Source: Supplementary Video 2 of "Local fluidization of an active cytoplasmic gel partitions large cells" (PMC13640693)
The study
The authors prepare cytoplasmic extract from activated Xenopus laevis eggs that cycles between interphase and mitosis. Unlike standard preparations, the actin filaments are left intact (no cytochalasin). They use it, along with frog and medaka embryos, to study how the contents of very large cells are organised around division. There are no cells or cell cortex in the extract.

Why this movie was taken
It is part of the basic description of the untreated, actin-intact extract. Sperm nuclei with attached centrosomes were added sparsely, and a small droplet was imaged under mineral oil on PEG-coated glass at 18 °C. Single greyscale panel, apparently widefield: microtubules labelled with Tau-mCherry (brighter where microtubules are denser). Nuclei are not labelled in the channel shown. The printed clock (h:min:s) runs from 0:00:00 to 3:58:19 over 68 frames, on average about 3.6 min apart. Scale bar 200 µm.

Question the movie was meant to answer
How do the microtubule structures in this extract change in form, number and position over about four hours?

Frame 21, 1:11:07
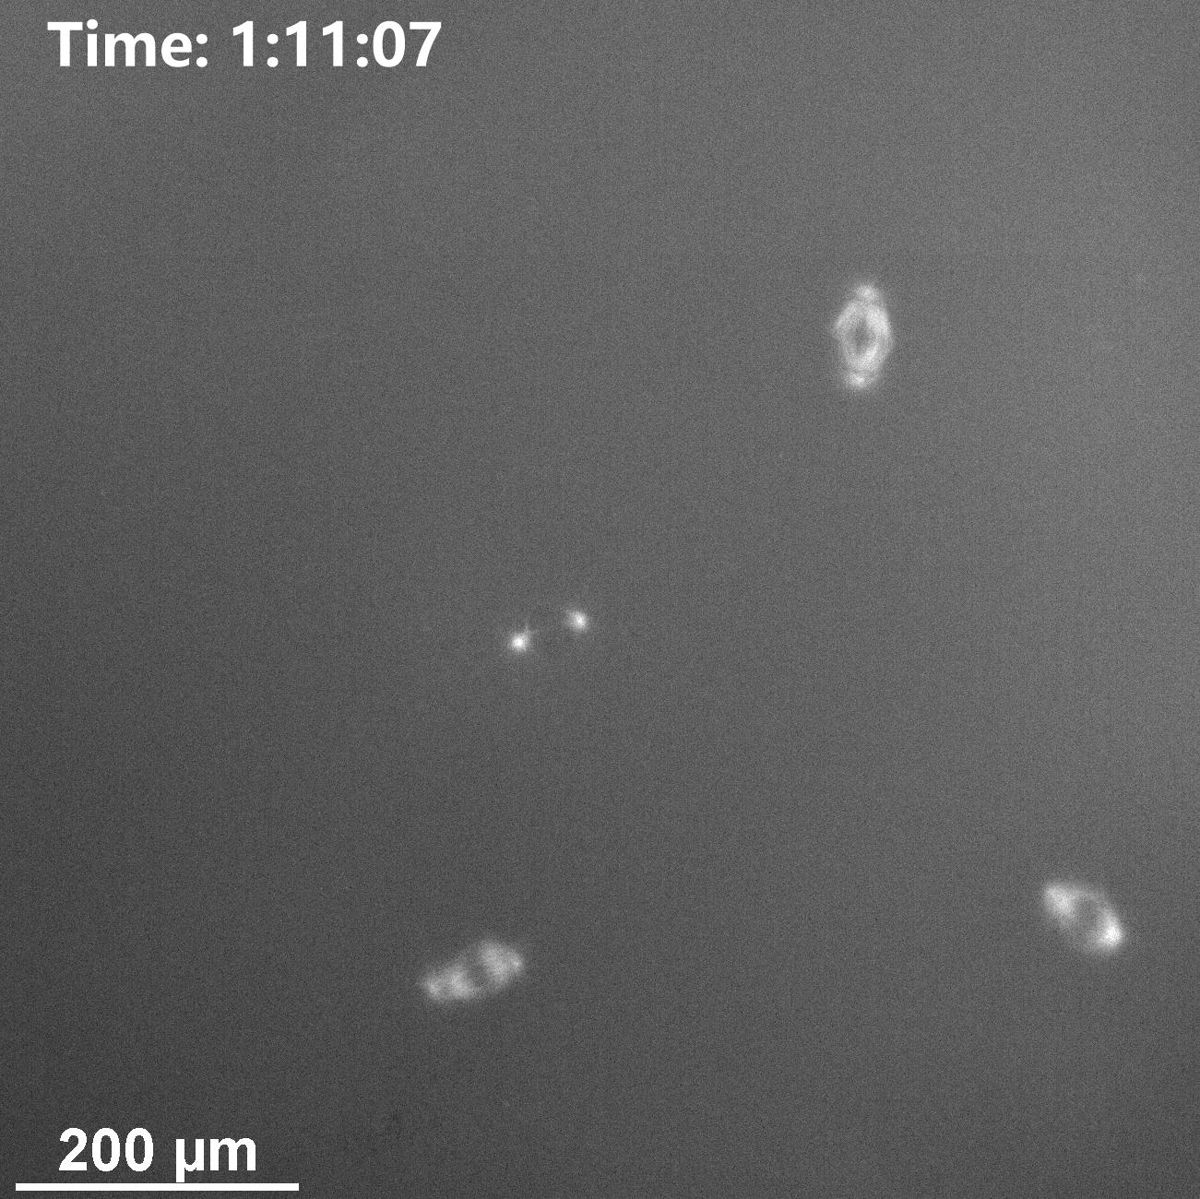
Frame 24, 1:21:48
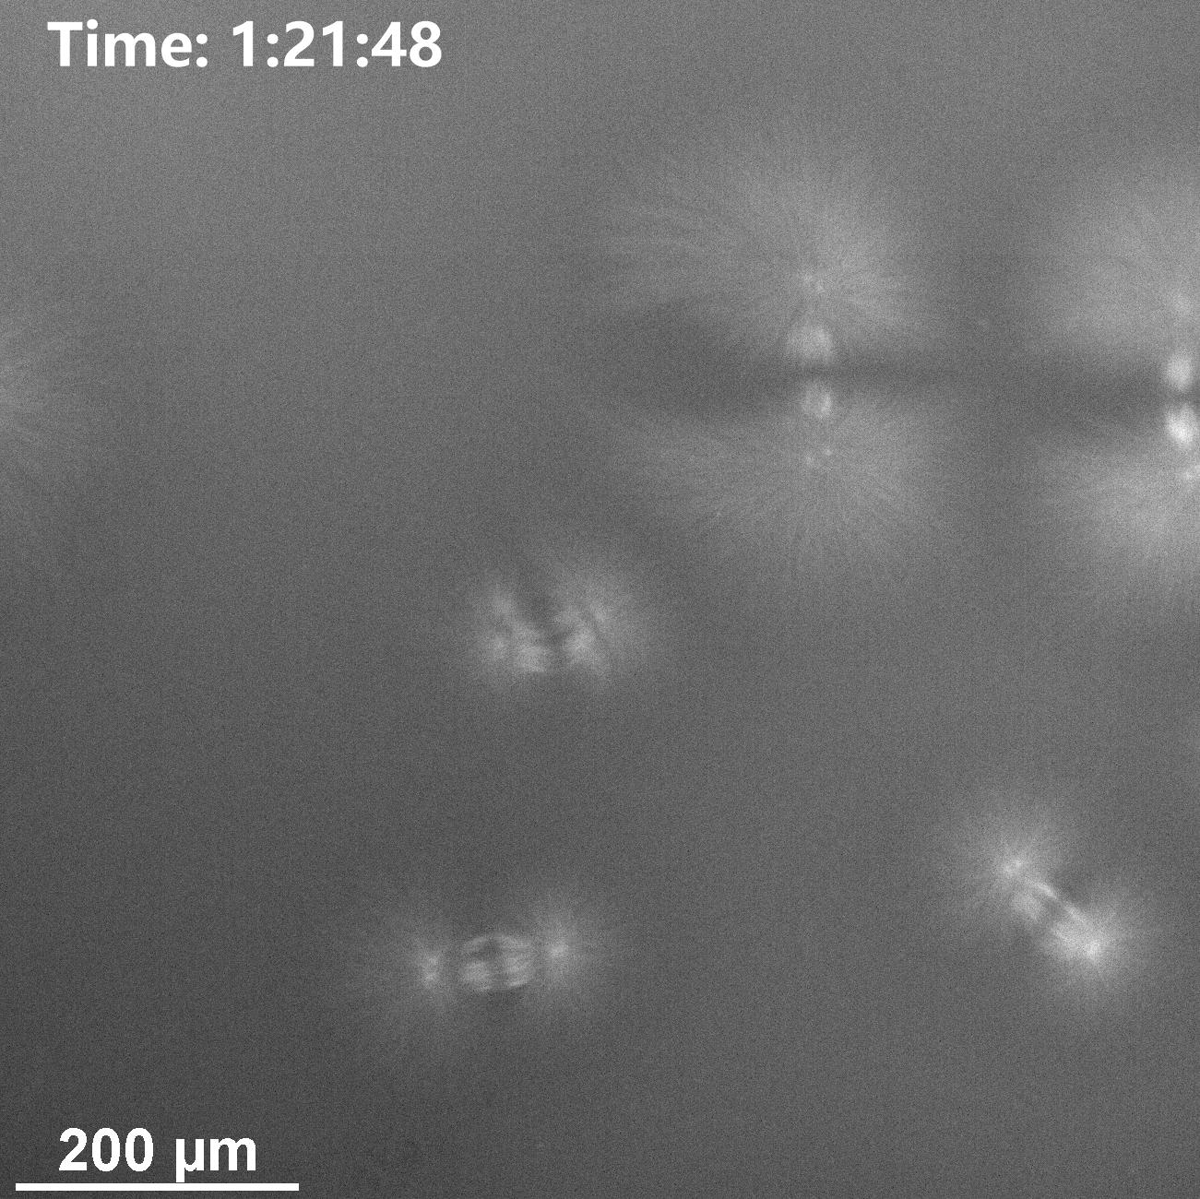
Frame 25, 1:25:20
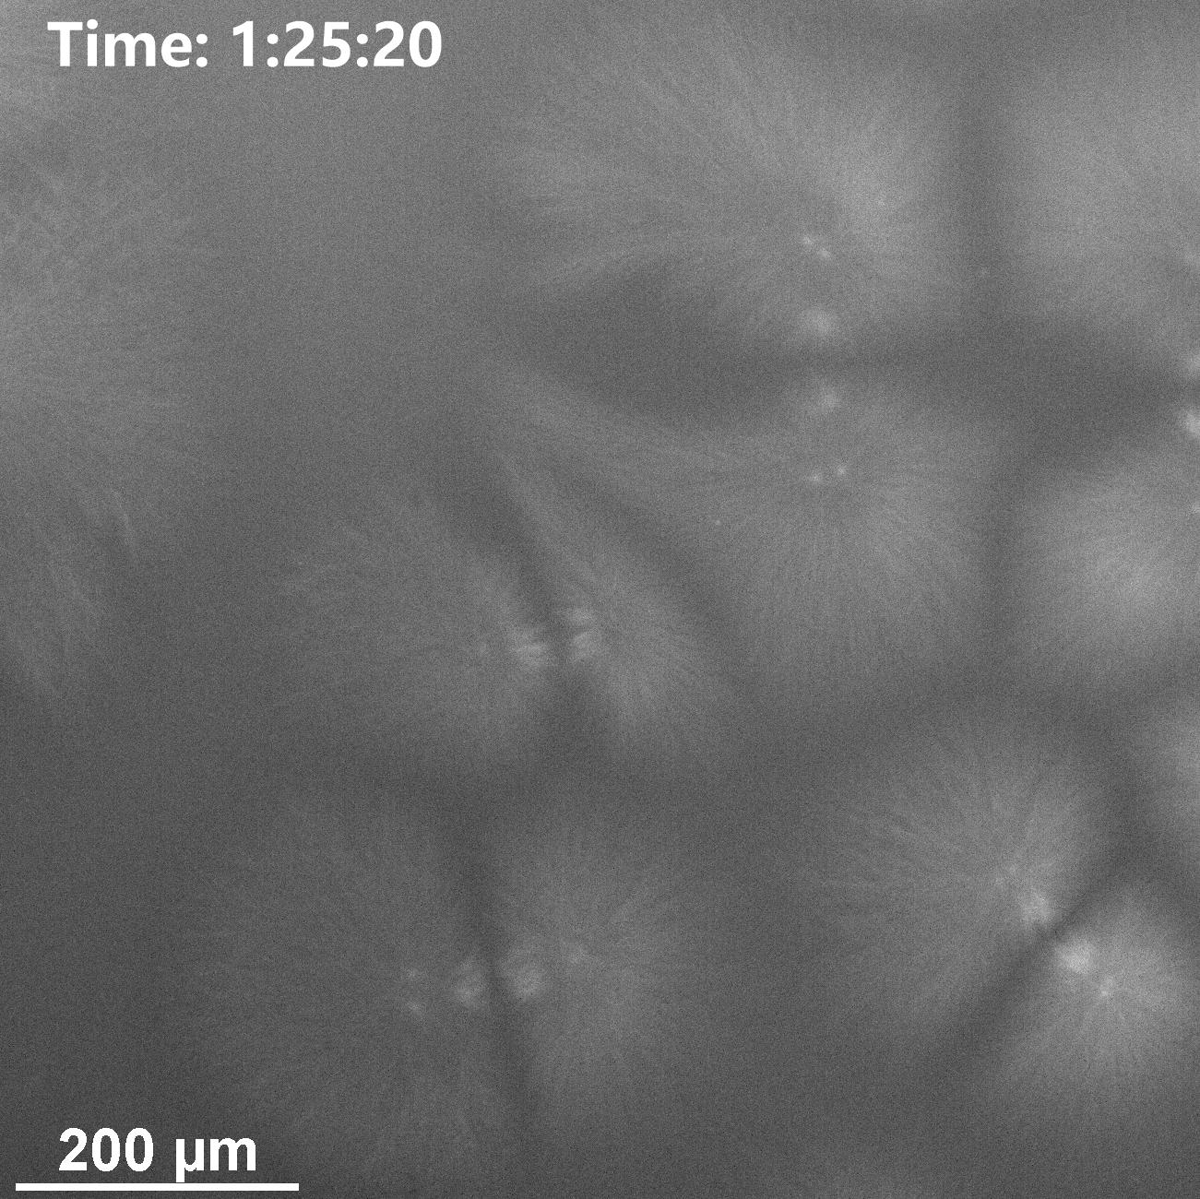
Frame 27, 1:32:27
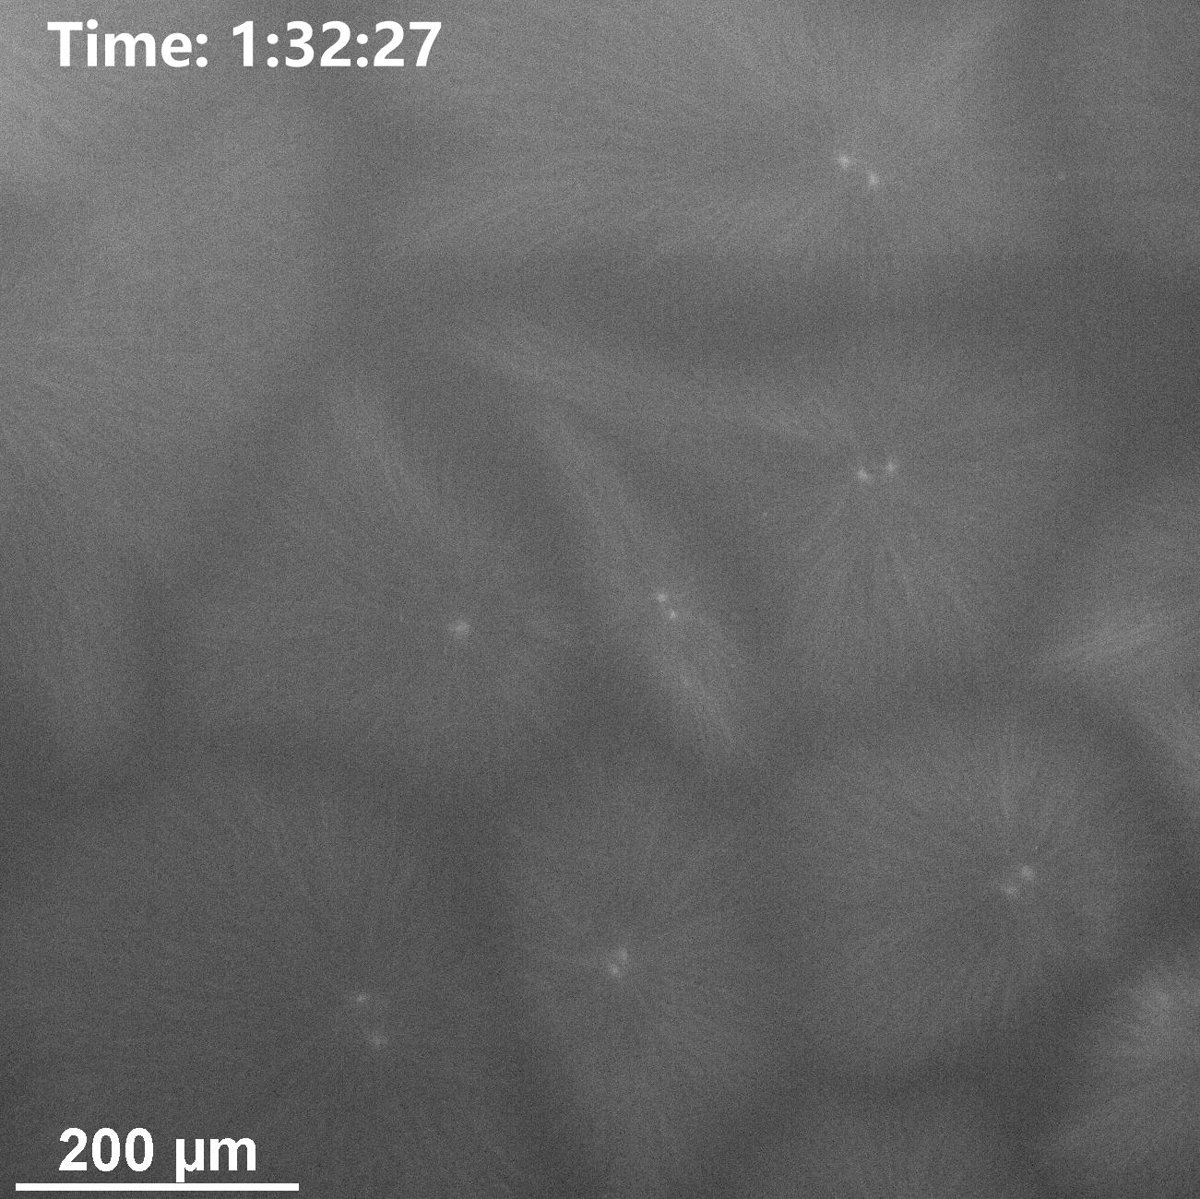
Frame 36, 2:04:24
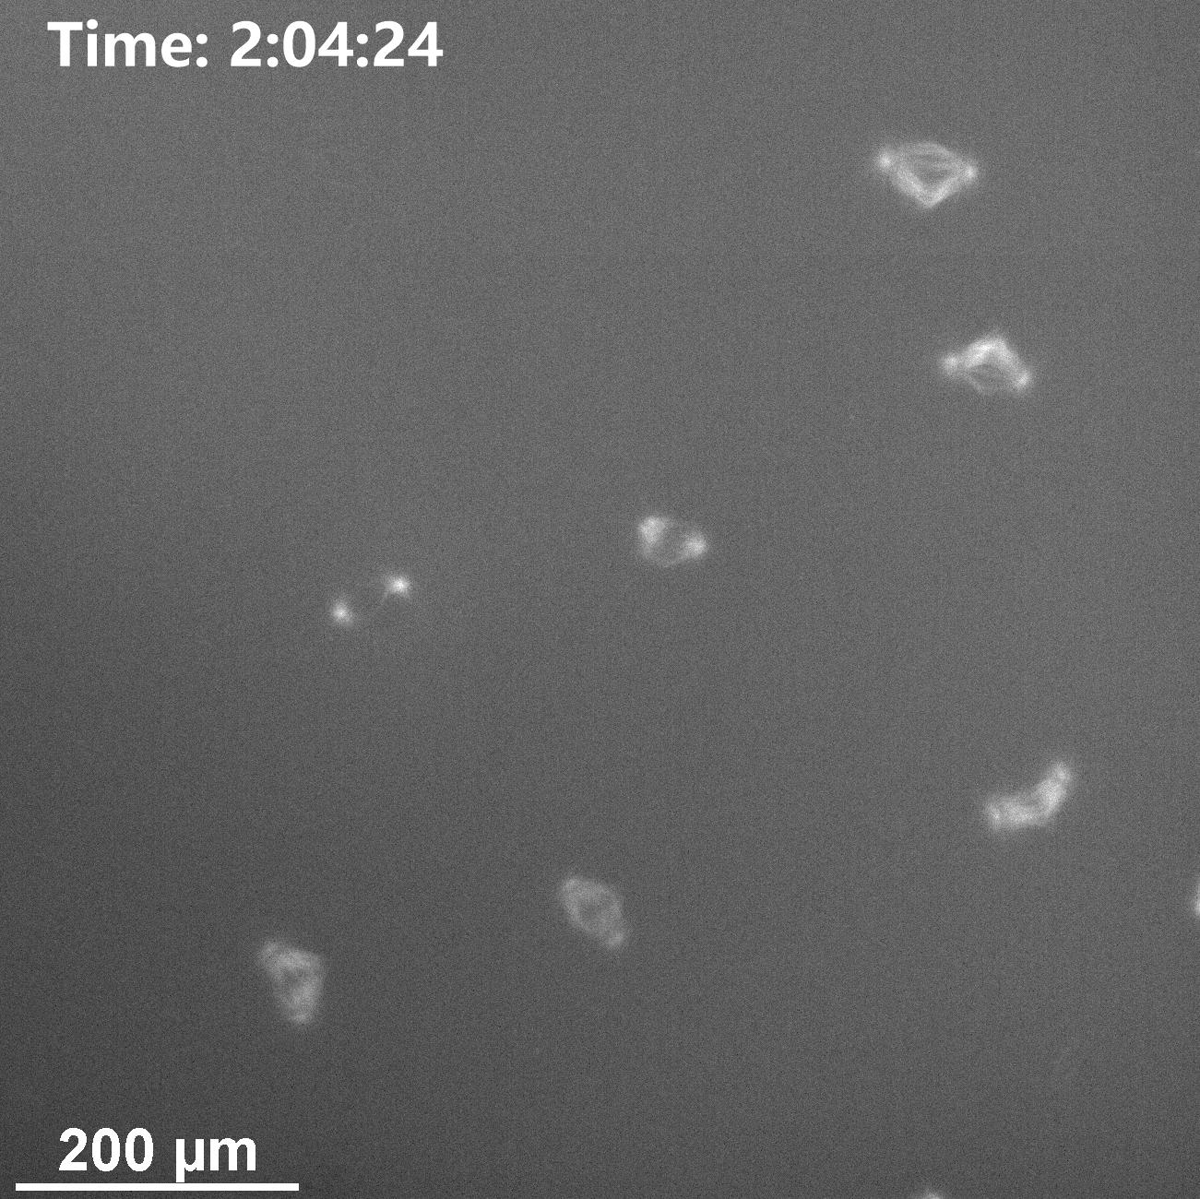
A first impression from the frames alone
Late mitotic entry runs through one family over four mitoses. Seen: at frames 20-22 this centre keeps a faint aster and then has two small asters without a spindle, although it lies between the leading centre and a lower-left centre that already has a spindle. One daughter is last at frames 35-36, and one granddaughter is last at frames 50-52 after neighbours on both sides have cleared. Close relatives are among the last to clear at frames 64-66. Inference: a smooth mitotic wave would not leave a late island in the middle. Something local and transmissible could delay it, such as a nucleus with altered DNA content or slow import, weaker centrosomes, or a patch of cytoplasm that travels with the asters. The late centres still grow asters almost with their neighbours, so time available for spindle assembly is cut short.

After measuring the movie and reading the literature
One family of centres enters mitosis last repeatedly
In one movie of dividing frog-egg extract without cell membranes, the centre that entered mitosis last was followed in 3 of 3 later divisions by one of its own descendants being last, although by the end five of eight family members were close to or ahead of the rest.

What is missing comes first. The cause cannot be tested in this movie, which has no nuclear or Cdk1 signal. Descent and position could not be separated: the nearest earlier centre is the mother in 9 of 11 and 18 of 20 cases. No other opened movie lasts long enough to test repetition through a family, and no figure was available.

The observation itself holds. In the second mitosis of the movie, the upper daughter of the lower-left spindle (A) enters last of 4 centres. Then its left daughter is last of 7, that cell's daughter P is last of 12, and P's daughter P2 is last of 22: 3 of 3 transitions. The order survives four thresholds, though P2's lead over a cousin is narrow. The lag behind neighbours is 3-6 min, roughly one to two frames. A plane wave with noise gives such a chain about 1.6% of the time, but the family was chosen after the fact.

The interpretation is only partly right. The delay is not a steadily slower clock: it rises from one to two frames and then falls, and after the first cycle the late line's intervals are ordinary. It resembles a phase that is handed on, and it can be lost: in cycle 5 only three of A's eight descendants are clearly late and three are early. Outside this family timing is not significantly inherited, so I do not extend the claim to others.

The claim that late centres regrow asters almost with their neighbours is partly right. In cycle 3 a gap of about two frames shrinks to about 0.7; in cycle 4 P is still last of nine timed. P then makes a bent spindle and P2 starts as a small rosette.

A defective nucleus remains possible. A's nucleus looks lobed, and those of P and P2 are hardly visible, but my shadow measurement was unreliable and in cycle 5 pointed the other way. In the GFP-NLS movie one of two sisters is late and lobed, with less NLS before entry; yet earlier the two are equal, and the late one is not smaller. Both have asters of similar extent by 1:21:25. That is one pair.

Published work shows that nuclei pace mitotic waves and that stronger NLS signal predicts leaders. I did not find persistence through a family in the source passages or my searches. A test: label DNA and NLS, add a Cdk1 reporter, image every 30 s, and move or remove a late compartment's nucleus.

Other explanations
1. A weak or irregular nucleus re-creates the delay (about 23%; could also be the trigger in the main account). For: A's nuclear shadow looks lobed at frames 17-19, those of its daughters small, those of P and P2 hardly visible; in the GFP-NLS movie the late sister is lobed with less NLS late in interphase, 54,000 v 71,000. Against: in that same movie both sisters have equal NLS at the two earlier time points (about 17,000 each, then 38,000 each), the late one has the larger area in the last two frames before entry (444 v 361, 465 v 439 px), and pixels are saturated. In the main movie shadow area did not explain entry; in cycle 5 the correlation had the opposite sign (rho 0.48, p 0.02), but the detector missed nuclei visible by eye. c8 has a large shadow and is late; l1 shows little nucleus and is early.
2. Meeting zone of waves from several sources, or the slow side of the field (about 17%). For: timing is largely smooth in space; a local map predicts as well as descent; P's one-frame lag behind nb1, about 110 um away, implies about 30 um/min, slower than published waves (54 um/min) but not impossible at 18 C. Against: centres 700 um apart differ by only about two frames, and family residuals remain above plane fits.
3. Weaker centrosomes (under 4%): mid-interphase pole brightness does not correlate with entry over all centres (rho 0.20, -0.43, -0.14, -0.16). A-left is the dimmest of 7 and P2 the dimmest of 22, but A and P are not the dimmest.
4. Artefact of sampling, threshold or tracking (under 3%): order holds at four thresholds.

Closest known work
Nearest: PMC7314552 (Nolet 2020; opened by keyword). Nuclei with the highest total GFP-NLS, or most isolated, predict where mitotic waves start; it implies that weak nuclei lag. Differs: no tracing by descent in the passages read.
PMC7755385 (Afanzar 2020; opened by keyword): nuclear sources run about 10 min (20%) ahead of the slowest regions; entry wave 54 um/min, regrowth wave 32 um/min. Differs: compares nuclei with slow regions, not related nuclei with each other.
PMC12979205 (Nature 2026; opened by keyword): extract compartments need synchronous cycles to avoid invasion. Differs: no inherited lateness in the passages read.
PMC11237086 (trigger-wave speed): abstract only.
Left as new: one family staying last through 3 of 3 further mitoses.

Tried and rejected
Nuclear shadow area against entry (failed on visible nuclei; inconclusive). Centrosome brightness and prophase pole separation against entry (no consistent correlation). A permanently slower clock in the late line (later intervals ordinary). Plane and quadratic wave fits as a full account (late centre among the top two residuals in cycles 3-5). Separation of lineage from position (not possible: the nearest earlier centre is the mother in 9 of 11 and 18 of 20 cases). Inheritance of timing in other families (not significant).

